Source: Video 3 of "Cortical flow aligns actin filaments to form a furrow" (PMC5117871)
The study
The authors image the thin actomyosin layer under the membrane of one-cell C. elegans embryos, measure filament orientation, cortical movement and cell shape, and compare them with a physical theory of the cortex as an active gel.

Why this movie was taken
It is part of the basic description of the cortex in unperturbed embryos (no RNAi), around the time cortical flow begins during polarity establishment. The embryo expresses NMY-2::GFP (non-muscle myosin II, tagged at its endogenous locus) and Lifeact::mKate2 (actin filaments). Left panel: cortical NMY-2::GFP. Centre: cortical Lifeact::mKate2 in the same embryo. Right: zoom of the boxed part of the centre panel, in a colour scale that appears to show intensity. Spinning disk confocal views of the cortical plane; embryos are slightly compressed on agar pads. The paper's still images have anterior to the left; this is not stated for the movie. Images every 2 s; printed clock (min:s) runs from 00:38 to 04:08. Scale bar 10 µm. The meaning of the magenta strip along the bottom is not stated.

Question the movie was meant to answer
How are cortical actin filaments and myosin organised over this period, and does their arrangement, distribution or movement change, and where?

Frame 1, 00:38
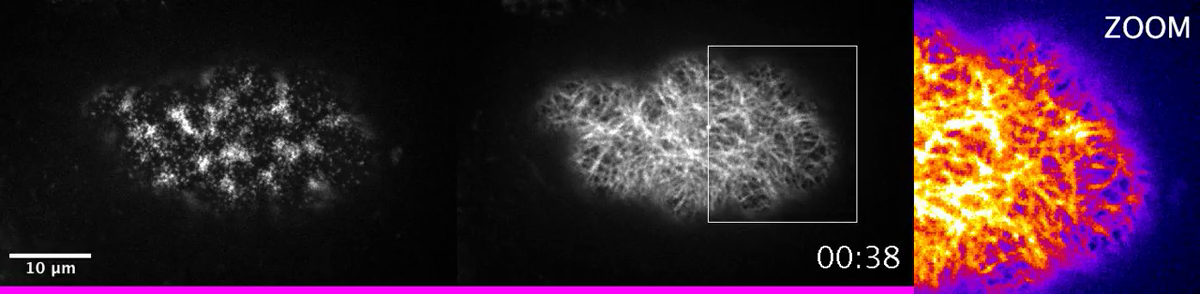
The one-cell C. elegans embryo is lined by a thin actomyosin cortex, a crosslinked actin meshwork on which NMY-2 minifilaments pull. RhoA signalling is known to drive both actin assembly and myosin activation here, in pulses that gather material into short-lived foci. In other work, a cue from the sperm-derived centrosome lowers contractility at the future posterior, so the unevenly tensed cortex flows anteriorly and helps carry anterior PAR proteins with it. The movie asks how filaments and motors are arranged as that flow begins, and whether flow reorganises them.

At this moment the cortex looks contractile but not clearly polarised. NMY-2 sits in irregular clusters a few micrometres across, with small puncta between them, along most of the visible surface. That patchiness fits pulsatile contraction, though one frame cannot show pulsing. Actin forms a continuous mesh of filaments and short bundles running in many directions, with no obvious shared alignment. Toward the boxed end the mesh opens into dark gaps crossed by thin strands; actin may be sparser there, but the membrane also curves out of the focal plane, which would dim it. That end is probably the posterior if the paper's orientation holds; a directional flow would test this.

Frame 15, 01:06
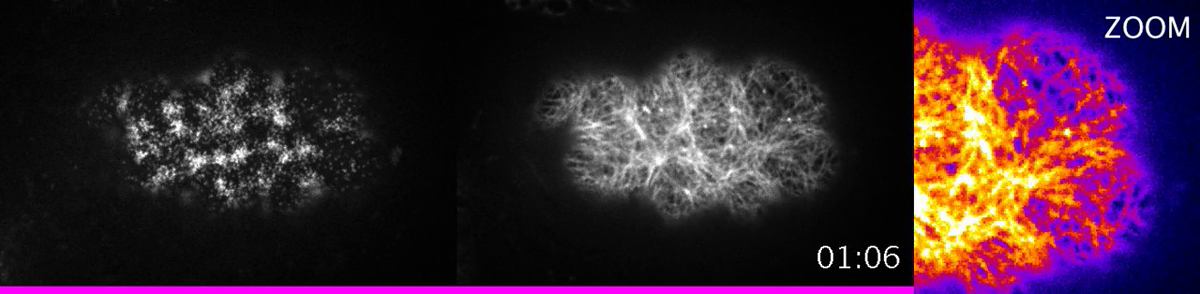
The cortex is now visibly contracting in local pulses, which remodel its actin mesh within tens of seconds. NMY-2 clusters change shape and regroup, several loosening into scattered puncta, while actin filaments gather into brighter bundles that radiate from dense nodes like rough asters. Between the nodes the mesh is finer and dimmer. Motors pulling filaments inward would produce this, although local assembly downstream of RhoA could also brighten the nodes. In the boxed end, one thick bundle stays bright for about 20 s, then breaks up by about 01:02 as a node further inward strengthens, so these structures are transient.

A slow directional flow is already under way. In the half nearer the boxed end, actin and NMY-2 creep together away from the tip at about 2 µm/min, slowing to about 1 µm/min by 01:06, and the drift fades toward the other end. That is less than a micrometre in all, easily missed beside the pulses, but it supports the boxed end as posterior. Near its tip, NMY-2 is now mostly small puncta and actin is sparser, an early hint of lower contractility, though curvature still confounds it. Filaments align locally around nodes, with no embryo-wide alignment.

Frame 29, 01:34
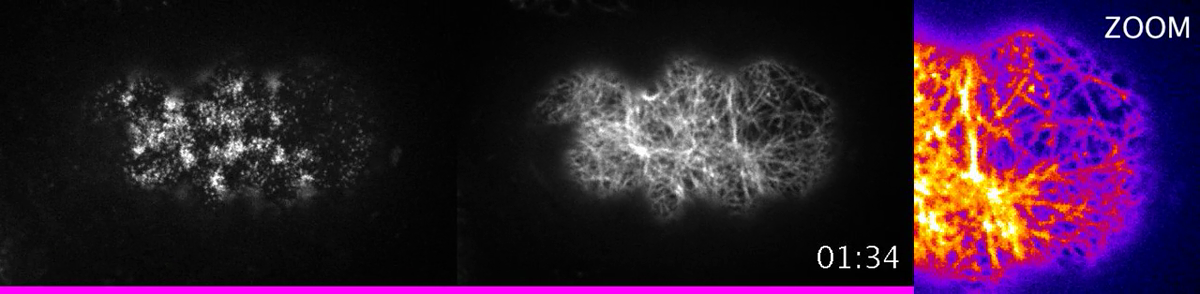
The cortex is becoming polarised, with contractile material lost from the boxed end and kept over the rest of the embryo. NMY-2 clusters persist elsewhere, but this end now carries only sparse, dim puncta. Its actin mesh has opened into thin, separate filaments around dark gaps. Those filaments stay sharp and the outline does not retreat, so curvature alone no longer explains the dimming. This supports the posterior assignment and probably reflects local loss of RhoA-driven contractility plus material drawn away.

At the border between the two regions, a broad actin patch narrows from about 01:16 into one straight bundle by 01:30, running across the long axis. Beside it, the bright core of an aster shifts away from the tip, its arms still fanning toward the sparse region, as the slow anterior creep continues at about 1 µm/min. The two halves also begin to slide past each other around the girth: anterior NMY-2 and actin drift one way at 1 to 2 µm/min, and the posterior starts to drift the other way. Counter-rotation of this kind is known from chiral torques in this cortex (PMC4269833). Compression by converging flow could align the transverse bundle, though a membrane fold there could also brighten it. Elsewhere, filaments remain mixed in orientation.

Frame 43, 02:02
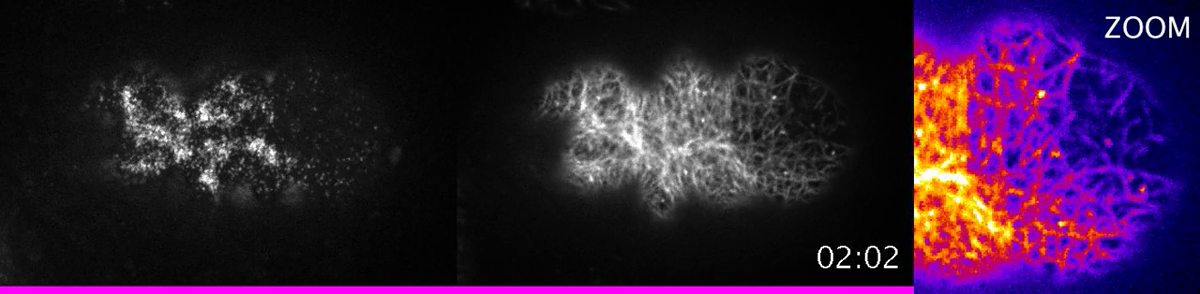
The posterior is losing its contractile network while myosin consolidates over the rest of the embryo. The posteriormost NMY-2 clusters withdraw from the border, and those remaining join into a more connected, branching patch. The core of the border aster also shifts anteriorly while its posterior arms dim and fragment.

Deeper in the posterior, actin thins in place: the mesh opens from about 01:44, and by 02:02 much of it is short, faint filaments around wide gaps. Compact actin puncta there drift a little toward the tip while border material moves anteriorly, so the cortex is spreading apart, but too slowly to account for the dimming. Filament disassembly or reduced assembly after RhoA loss probably contributes, and in other work Lifeact::mKate itself segregates anteriorly and labels posterior actin poorly (PMC6679585), which would exaggerate the loss.

The posterior also begins to sweep around the embryo's girth. Actin puncta and NMY-2 specks move sideways together, reaching about 4 µm/min, while the anterior cortex drifts the opposite way at about 2 µm/min, which fits counter-rotation driven by active torques better than rolling of the whole embryo.

The transverse bundle broadens and fades into a sharp edge that barely moves, which suits a relaxing bundle or stationary membrane fold. Filaments just anterior to it take on a weak transverse bias, but I still see no embryo-wide alignment.

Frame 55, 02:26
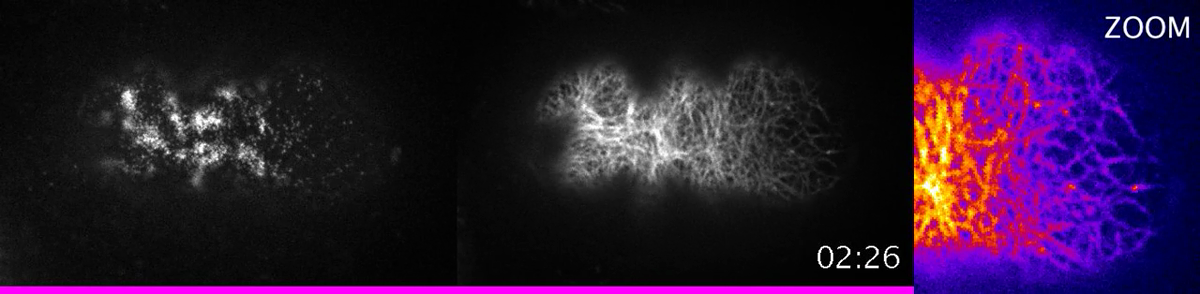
The posterior cortex now sweeps around the girth at about 5 to 7 µm/min while its actin network stays thin and keeps rearranging. Two long-lived actin puncta there travel 2 to 3 µm sideways, drifting slightly tipward, and NMY-2 specks move with them, so they report cortical motion. Nearer the border, anterior flow strengthens to about 3 µm/min. The anterior cortex stops its opposite drift soon after 02:02, so the two halves still shear past each other, mostly through posterior movement.

Short posterior filaments give way to long ones spanning the gaps by 02:10 to 02:18, including one bundle running along the long axis toward the tip. By 02:26 finer crossing filaments fill many of the gaps. The overall actin signal there does not recover, though, so this looks like rearrangement of a sparse mesh, with some new assembly or elongation, perhaps formin-driven, rather than regrowth. NMY-2 there remains sparse puncta, so little motor-driven compaction follows.

Anteriorly, NMY-2 condenses into more separate, compact foci, and dense actin withdraws from part of the border, consistent with continued contraction. Transverse alignment strengthens in the central cortex and near the border, with steep filaments clearest from about 02:18, but the posterior mesh remains mixed.

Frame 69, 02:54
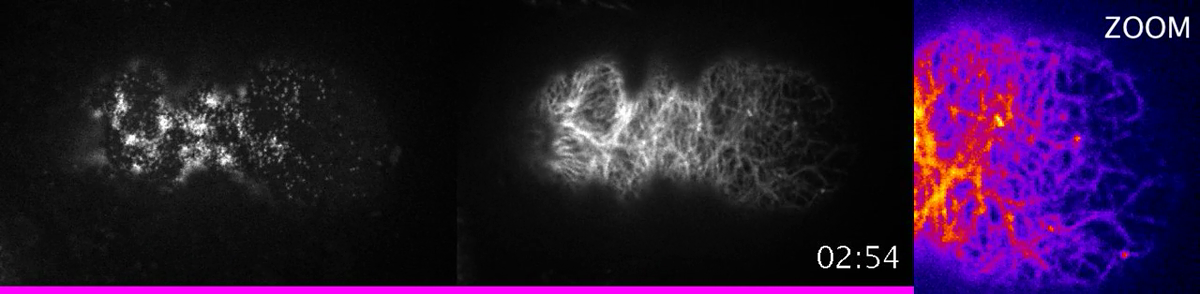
Anterior flow is speeding up while the posterior keeps sweeping around the girth. Near the border, NMY-2 puncta move anteriorly at about 6 µm/min and sideways at about 4 µm/min, and a bright pair of actin puncta travels anteriorly by about 3 µm. Deeper in the posterior the sideways motion dominates: two long-lived puncta and a neighbouring filament bundle sweep together by a few micrometres, the punctum nearest the tip furthest. Anterior NMY-2 clusters hardly shift sideways for most of the interval, which argues against the whole embryo rolling. The sense of the posterior sweep, counterclockwise seen from the posterior pole if the image is not mirrored, matches the chiral flow that active torques are known to drive in this zygote (PMC4269833), so slippage of the posterior surface is less likely.

Between the facing indentations, actin filaments line up steeply across the long axis by about 02:36 to 02:44, the clearest regional alignment so far. Compression where flow converges probably turns them, perhaps prefiguring the pseudocleavage furrow. The alignment weakens but does not vanish by 02:54, as thick bundles outline an anterior lobe. The posterior mesh keeps opening and refilling with mixed orientations. NMY-2 there remains punctate, though more puncta are visible by 02:54, so myosin is not absent from this moving cortex.

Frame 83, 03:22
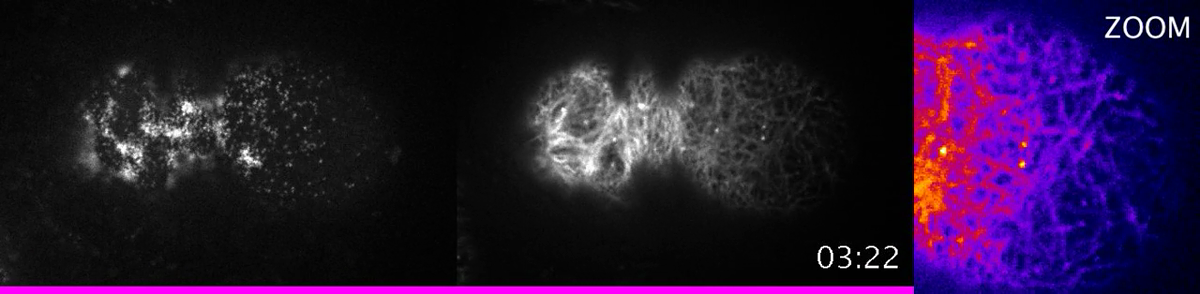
The cortex now flows anteriorly into a narrowing waist, probably the early pseudocleavage furrow. Anterior speed behind the waist rises to about 9 µm/min, and anterior flow becomes the main movement. A pair of posterior actin puncta and the bright punctum nearer the border travel anteriorly together by several micrometres. The girth-wise sweep does not stop: the pair also moves sideways by almost half as much, and a punctum on the trailing side of the sweep still moves mainly sideways until about 03:20. The posterior end of the embryo stays put, which argues against whole-embryo drift. The flow has therefore turned toward the anterior while keeping a chiral component.

Between the deepening indentations, actin filaments again run steeply across the long axis, clearest at 03:04 to 03:18. The weakening at 02:54 was therefore temporary. Compression by converging flow probably turns filaments into this band, where their tension could then deepen the furrow.

NMY-2 stays clustered in the waist and anterior lobe, and puncta on the waist's posterior side gather into one compact cluster by 03:12. Other posterior NMY-2 puncta become more numerous but do not coalesce. The thick longitudinal actin bundle there disappears by 03:04, and a finer, mixed-orientation mesh replaces it. Posterior actin still dims overall, so assembly probably replenishes only part of what the flow carries away.

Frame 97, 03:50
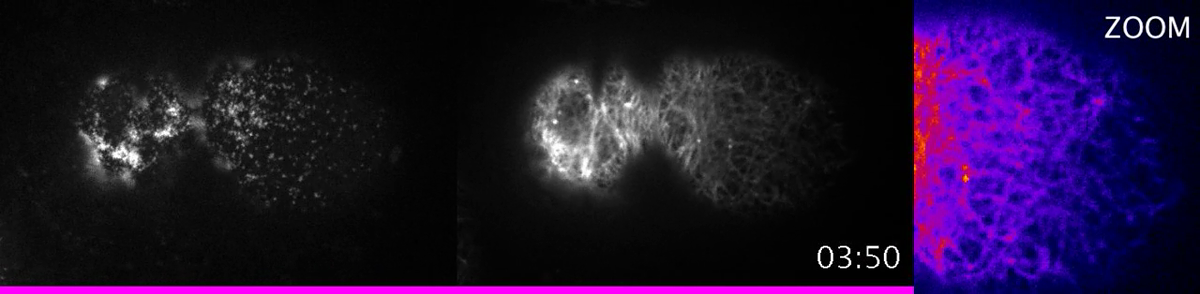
Anterior flow continues as the pseudocleavage furrow deepens, and the posterior cortex feeds material toward it. The long-lived pair of actin puncta travels several micrometres anteriorly at a fairly steady 8 µm/min or so, with a smaller sideways drift, and a briefer punctum behind it moves the same way before fading. The pair also draws closer across the embryo's girth, perhaps because the surface narrows there. The posterior-side NMY-2 cluster is carried to the rim of the furrow, where it blurs and dims by 03:50, probably because the folding surface takes it out of focus, though some disassembly is possible.

The waist pinches from a broad neck to a tighter constriction, losing roughly 2 µm of visible width. Steep actin filaments persist in and just behind it, consistent with flow compression maintaining transverse alignment and their tension aiding ingression.

The dense actin border retreats toward the furrow, and the posterior retains a fine, mixed-orientation mesh that dims only slowly, so assembly probably replaces most of what is exported. Posterior NMY-2 puncta become denser near the furrow without forming large clusters, while the strongest myosin accumulates on one side of the anterior lobe.

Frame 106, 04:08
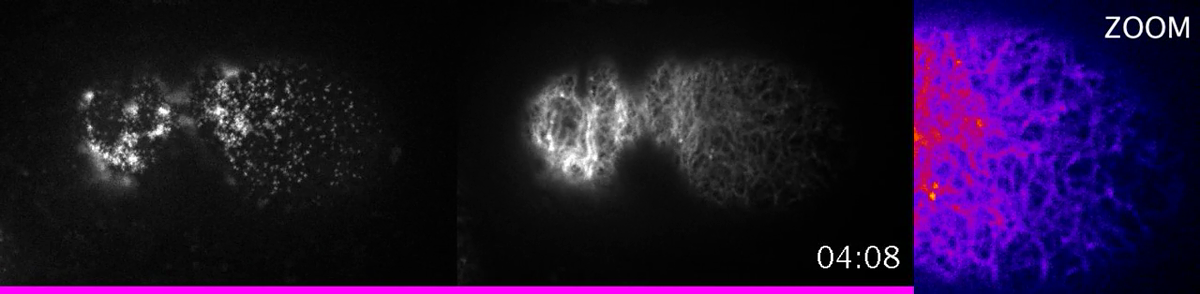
The zygote keeps its anterior flow, but contraction now strengthens just behind the pseudocleavage furrow rather than narrowing the waist much further. The long-lived posterior actin punctum travels another 2 µm or so anteriorly at a steady pace, with a smaller sideways drift. From about 03:56, NMY-2 puncta next to the furrow gather into brighter clusters and actin brightens with them, while those toward the tip stay sparse and separate. Converging flow probably crowds them together, though local myosin activation could also contribute, since the clusters brighten within seconds while the flow speed hardly changes.

In the anterior lobe, the strongest NMY-2 patch stays on one side but loosens into smaller foci, and other foci brighten toward the waist, while the centre of the lobe remains myosin-poor. Actin gathers into a thick, steep bundle across the lobe. Contraction therefore still remodels the cortex there.

Actin within the furrow itself dims slightly while a moderately dense mesh extends further back. The posterior network persists with mixed orientations, suggesting continued assembly. Transverse alignment now spans the furrow and the anterior lobe, but not the posterior, so it remains regional.

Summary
Myosin pulls on a crosslinked actin mesh that is continually rebuilt. When contractility becomes uneven, the cortex flows toward the more contractile side. From 00:38 to 01:06, NMY-2 clusters cover most of the visible surface and actin gathers into short-lived asters, consistent with pulsed contraction, while the posterior half already creeps anteriorly at 1 to 2 µm/min. By 01:34, one end, the posterior, has lost its myosin clusters and its actin has thinned. The clusters near the border withdraw anteriorly by 02:02. Posterior actin gaps partly fill around 02:26, but the actin signal there keeps falling overall, and NMY-2 remains as small puncta.

The halves first slide past each other around the girth. The posterior sweeps at about 5 to 7 µm/min from about 02:00, and anterior flow then builds from about 3 µm/min at 02:10 to about 9 µm/min after 02:58, with a sideways component persisting through 04:08. Meanwhile a waist deepens, probably the pseudocleavage furrow, and actin filaments run steeply across the long axis there. Converging flow probably turns them, and their tension could help the furrow ingress. By 04:08, NMY-2 gathers just behind the furrow, while the anterior lobe keeps strong foci and thick bundles.

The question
The movie answers this largely. Distribution clearly changes: myosin goes from widespread clusters (00:38) to anterior clusters and posterior puncta (01:34 to 03:22), with later clustering behind the furrow (from about 03:56). Actin stays dense anteriorly, and the posterior keeps only a sparse mesh. Movement changes from a slow creep, through counter-rotation (about 01:20 to 02:00), to fast anterior flow. Orientation starts mixed; a transverse bias builds in the central cortex from about 01:45, peaks around 02:38 to 02:46, weakens partly by 02:54, returns from 03:04 to 03:18, and later extends into the anterior lobe, while the posterior stays mixed. Alignment grows as flow accelerates, but the movie does not show that flow causes it. Modelling of this zygote supports compressive flow as a cause (PMC13630317); a test needs flow perturbed, and furrow curvature hides some filaments.

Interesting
1. Posterior actin thins faster than the early flow could dilute it, and does not recover. Reduced assembly or faster disassembly after RhoA loss may contribute. I am sure of the dimming but not of its size, because Lifeact::mKate exchanges slowly and segregates anteriorly in other work (PMC6679585). Repeating this with Lifeact::GFP or single-molecule actin imaging could test it.

2. The posterior sweeps around the girth before fast anterior flow takes over. The anterior first drifts the opposite way, the sense matches the known chiral flow (PMC4269833), and a second embryo of this study without RNAi does the same. I am fairly confident that active torques drive this. Why the sideways motion leads the anterior flow is open; mildly altering RhoA activity and tracking when each component starts would help.

3. In the anterior lobe, a myosin-poor centre persists for a minute or more, ringed by NMY-2 foci and thick actin bundles. Contraction may locally exhaust or inhibit itself, or that centre may simply bulge or curve out of focus. My confidence is low. Volumetric imaging with a RhoA activity sensor could distinguish these.

